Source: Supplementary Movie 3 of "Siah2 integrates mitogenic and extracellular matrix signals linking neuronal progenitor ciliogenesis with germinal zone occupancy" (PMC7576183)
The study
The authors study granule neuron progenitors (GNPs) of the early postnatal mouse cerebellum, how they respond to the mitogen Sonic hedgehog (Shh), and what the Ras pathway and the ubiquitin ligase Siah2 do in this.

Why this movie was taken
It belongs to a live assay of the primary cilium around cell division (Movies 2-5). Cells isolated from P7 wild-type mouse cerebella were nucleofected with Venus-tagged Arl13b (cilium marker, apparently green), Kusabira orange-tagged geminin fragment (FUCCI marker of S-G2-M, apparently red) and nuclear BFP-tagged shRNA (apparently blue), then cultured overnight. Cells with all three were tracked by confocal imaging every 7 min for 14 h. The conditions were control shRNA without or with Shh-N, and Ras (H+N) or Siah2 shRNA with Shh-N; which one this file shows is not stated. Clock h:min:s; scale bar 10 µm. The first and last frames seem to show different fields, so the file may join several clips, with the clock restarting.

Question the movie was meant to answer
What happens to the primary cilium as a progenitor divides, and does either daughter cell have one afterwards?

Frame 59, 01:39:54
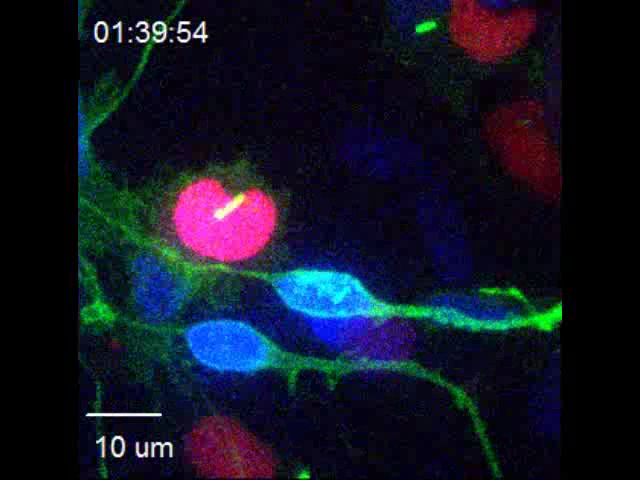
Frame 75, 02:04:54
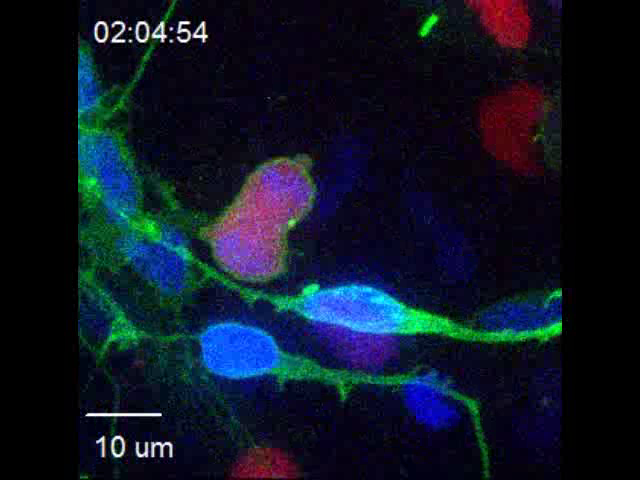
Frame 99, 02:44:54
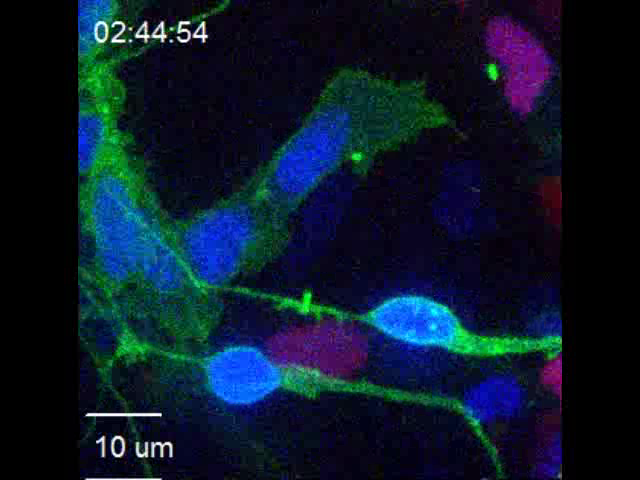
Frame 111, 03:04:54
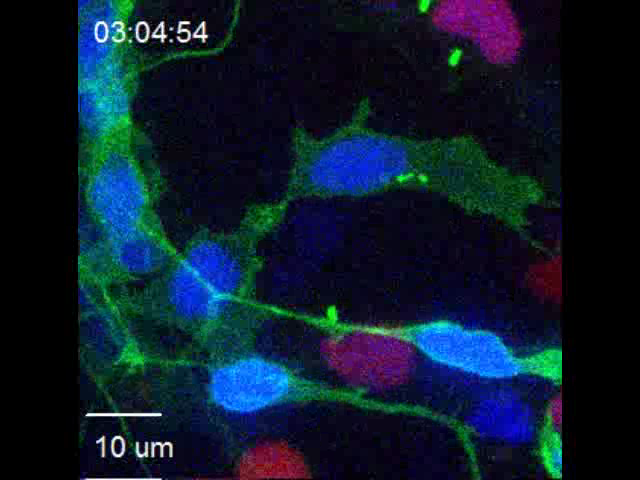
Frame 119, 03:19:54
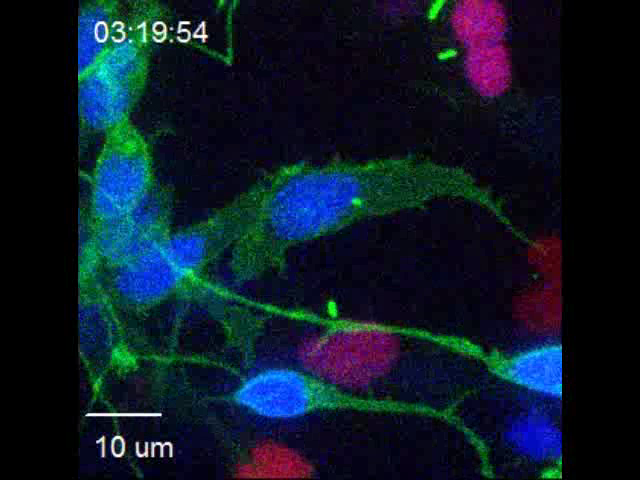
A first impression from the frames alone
Cilium persists to nuclear envelope breakdown, then collapses within one time step. Frames: four geminin-positive progenitors keep an Arl13b rod until about breakdown. In two of them a rod is still present when geminin first leaks out, and a spot or nothing larger is seen 5 min later. Established: many cell types resorb cilia earlier and more slowly. Inference: the trigger is a fast event tied to mitotic entry, such as shedding, internalisation or severing, so Shh reception could last to the end of G2. Four concordant cells make tilt an unlikely explanation.

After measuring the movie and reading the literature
Progenitor cilia last until mitosis, then vanish
In 4 of 4 dividing cerebellar progenitors checked, a visible cilium remains until about when the nucleus opens at mitosis, but it collapses from near full length within one or two 5-minute steps in only 2 of the 4, and such late loss is already published.

What cannot be tested comes first: there is no 3D stack, axoneme or centriole marker and no Shh readout, so how the cilium is lost, and whether Shh is received to the end of G2, is inference.

Question. Granule neuron progenitors need a cilium to receive Shh, yet the centriole beneath it must serve mitosis. How late is the cilium kept, and how does it go?

Observation. The movie holds one image per 5 min. In 4 of 4 cells named, an Arl13b rod or short rod lasts until about when geminin leaves the nucleus. Abrupt loss from near full length occurs in 2 of 4. Cell 4 carries a 4 um rod, about 3.3 um at first leak, and a 0.7-0.8 um dot 5 min later; flux falls 44,479, 27,409, 2,929. Cell 1 goes from rod to stub in the step in which geminin spreads. Against the claim, cell 3 shortens from 2.7 to 1.8 um before becoming a dot, and cell 2 dims over about 20 min before leak and keeps a stub. The claim of four concordant sudden collapses is not upheld.

Other movies. In Movie 4, one cell loses its rod late, starting before visible leak; another keeps a bright Arl13b body through mitosis; a third has only a dot. Movies 2 and 5 show mainly persistent spots and do not test a rod.

Explanation. Late premitotic disassembly with mixed kinetics fits best. Tilt is unlikely, because flux is lost and no rod returns during mitosis. Mechanism stays open: body Arl13b rises around loss, but in cell 4 it was as high earlier with the rod intact, in cell 1 it rose beforehand, and in cell 2 it did not rise lastingly. An edge particle in one Movie 4 cell hints at shedding, no more.

Prior knowledge. The source discussion says cilia persist through S, G2 and early M and are quickly disassembled, which it ties to late M and cytokinesis; these four cells lose the rod earlier. Fig. 5 scores only ciliogenesis after division. Ford 2018, the nearest paper opened, saw Arl13b loss immediately before envelope breakdown in 3T3 cells. EM of P7 cerebellum found cilia in most S/G2 progenitors and none in mitosis. A 2019 study described gradual, instant and combined loss in kidney cells.

Verdict. Real but ordinary. What is left is finer timing in primary GNPs: a rod outlasting the first leak in 2 of 4 cells, near full length in 1.

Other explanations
Tilt along the optical axis, about 5-10 %: shortens a rod but should keep its flux; flux fell about 15-fold in cell 4 and did not recover. Not excluded for single frames, and the projection method is unknown.
Focus loss, about 5 %: geminin and cell rim stay sharp, and a dot stays in focus in cells 1 and 3.
Arl13b leaving while the axoneme stays, about 10 %: not testable here.
Shedding/severing, internalisation, fast resorption: not separable; no preference is justified by these data.
One fast trigger in all cells (first reader's reading), under 10 %: 2 of 4 cells go against it (cells 2, 3), plus the Movie 4 cell that keeps its Arl13b body.
Shh reception to the end of G2: untested.

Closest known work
PMC6251972 (Ford 2018, passages opened), nearest: live Arl13b + FUCCI in 3T3 cells, loss of ARL13B often immediately before envelope breakdown, within the 20 min frame interval; rapid loss just before mitosis in biliary organoids. Same finding and marker logic; differs in cell type and coarser sampling. Left as new: only 5 min timing in primary GNPs.
PMC11320830 (2024, passages opened): EM of P7 cerebellum; cilia in most S/G2 GNPs at G1-like length, disassembly just before mitosis, none on mitotic centrioles; disagrees with the source paper on persistence into mitosis; cites Ho 2020 (not opened; not returned).
PMC6699714 (2019, passages opened): gradual, instant and combined loss in IMCD3 cells, with whole-cilium shedding; serum-triggered, and loss events are not aligned to envelope breakdown in the passages read.
PMC7576183 (source, passages opened).

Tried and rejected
Nearest-object tracking (a check returned nothing; a check misled by neurites and scale bar), replaced by zooms and nucleus-anchored measurement. Ring/nucleus geminin ratio was a poor breakdown marker because the mask grows with the leak; core-red fall and cell shape used instead. A check stopped with an error before cell 2, so cell 2 rests on checks. Comparing rod flux lost with body flux gained cannot separate reabsorption from rounding or neighbours. Searches 29-31, 34-36, 39 returned no open GNP study timing Arl13b loss against envelope breakdown in minutes; this does not show that none exists.

